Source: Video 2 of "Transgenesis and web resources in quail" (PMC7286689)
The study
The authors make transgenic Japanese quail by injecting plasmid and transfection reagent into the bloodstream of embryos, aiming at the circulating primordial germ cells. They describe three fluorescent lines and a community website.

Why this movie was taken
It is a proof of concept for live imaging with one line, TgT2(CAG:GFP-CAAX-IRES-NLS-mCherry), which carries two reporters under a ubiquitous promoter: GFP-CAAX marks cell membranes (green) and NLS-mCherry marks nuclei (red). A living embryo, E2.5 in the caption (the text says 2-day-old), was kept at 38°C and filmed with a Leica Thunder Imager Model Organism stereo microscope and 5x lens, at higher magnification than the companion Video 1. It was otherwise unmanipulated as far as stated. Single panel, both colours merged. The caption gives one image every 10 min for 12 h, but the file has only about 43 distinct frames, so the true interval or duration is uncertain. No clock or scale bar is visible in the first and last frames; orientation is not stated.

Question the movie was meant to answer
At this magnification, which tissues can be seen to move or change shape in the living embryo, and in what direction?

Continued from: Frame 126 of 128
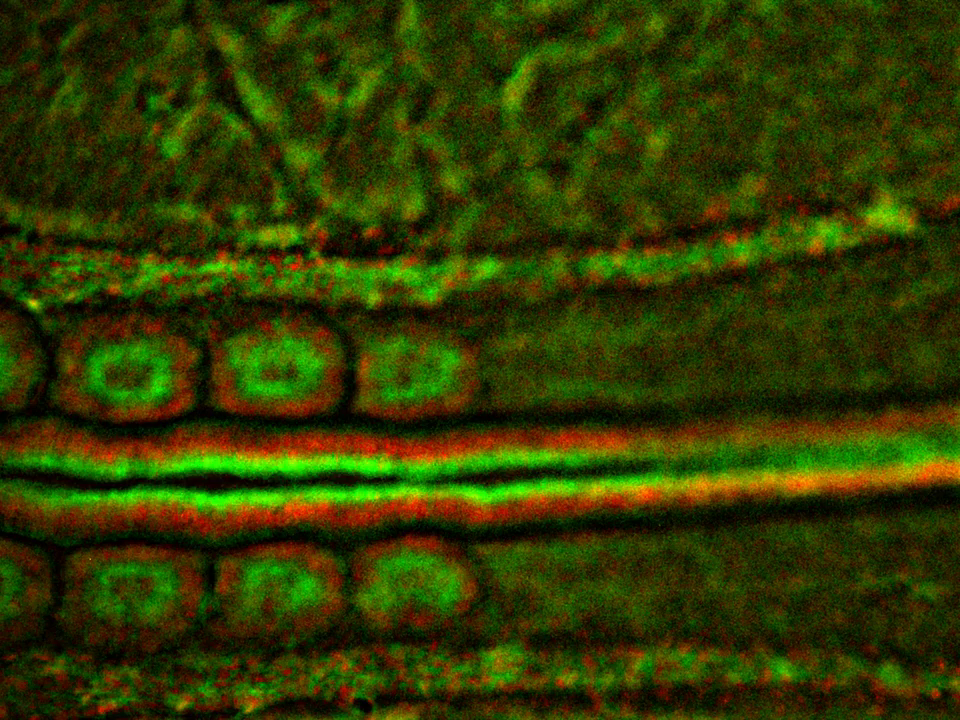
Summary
The quail trunk lengthens while an anterior-to-posterior wave turns presomitic mesoderm into epithelial somites. Each block gathers GFP-CAAX-rich membrane in its core, arranges NLS-mCherry nuclei around its rim, then separates by an open gap. The first cleft deepened by frame 18. Gaps followed behind the second pair by frame 51, the third by 87 (one side first) and the fourth by 111. The fifth pair rounded by 117 but never gained an open posterior gap. By frame 87, older somites showed central cells, probably the core cells of the somitocoel. The neural tube lumen was already pinched opposite the first two somites in frame 1, and further pinches formed opposite later blocks. Lateral strands, probably nephric ducts, extended posteriorly; the better-resolved tip advanced until about 117–120, then held while the somites kept drifting.

The file holds 43 distinct images, and the last two fully opened gaps took about 10 images per pair. At 10 min per image that is roughly 100 min, close to the 90 min known in chick (PMC11025740). Spread over the stated 12 h it would be about 170 min, so a 7 h recording fits better, though development may simply have been slow.

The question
The movie answers this partly, and clearly for several tissues. Somites form posteriorly while existing ones drift anteriorly (frames 18, 51, 87, 111). The presumed nephric ducts extend posteriorly, and both gain on the somites (frames 1, 51, 87); one tip remains trackable to 126. It stays about three and a half somite lengths behind the newest gap (51, 87, 111), as chick nephric ducts keep a constant interval (PMC4510593). The neural tube changes lumen shape and moves anteriorly beside the somites. Its drift, summed over the movie, falls to less than half at its posterior end, while the spacing of formed clefts hardly changes, so stretching lies mainly behind the somites. Lateral vessels drift anteriorly, but refocusing obscures their remodelling.

The whole embryo also shifts sideways, so only movements relative to neighbours are secure. Anatomical direction is inferred from segmentation. Single-cell migration, tissue identities and true speeds are not resolved.

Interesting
1. The neural tube lumen pinches opposite somite bodies and opens near clefts, one segment at a time: opposite the second somite from frame 1, tightening at the third and fourth by 69 and at the fifth by 117, while older pinches open. Rounding somites may squeeze it most as they form. I am moderately confident of the register but less of the relaxation, because most of the opening came with a refocus at 87–93. Afterwards, the fifth pinch tightened while the fourth opened a little further. Removing somites on one or both sides, or blocking their epithelialisation, should abolish the register; lumen pressure should be tested separately.

2. The better-resolved duct tip alternates pointed advance with blunt pauses (102–126), while a shaft landmark moves anteriorly. The duct may lengthen through leader-cell migration with followers stretching or intercalating; in chick, leaders extend and retract processes while rear cells stay static (PMC4510593). Confidence is moderate for lengthening and low for the pauses. Pax2 staining would test identity, sparse labelling would track cells, and leader ablation would test pulling.

3. The fifth pair rounds and lines its posterior face with nuclei before any open gap appears (117–126), as the fourth did at 87. Electron microscopy in chick also finds epithelialisation beginning well before a somite separates (PMC9919497); whether it helps cause separation is untested here. Confidence is moderate, since a narrow gap could be unresolved. Confocal imaging of fibronectin, N-cadherin and apical markers would establish the order, and disrupting fibronectin or integrin would test the cause.

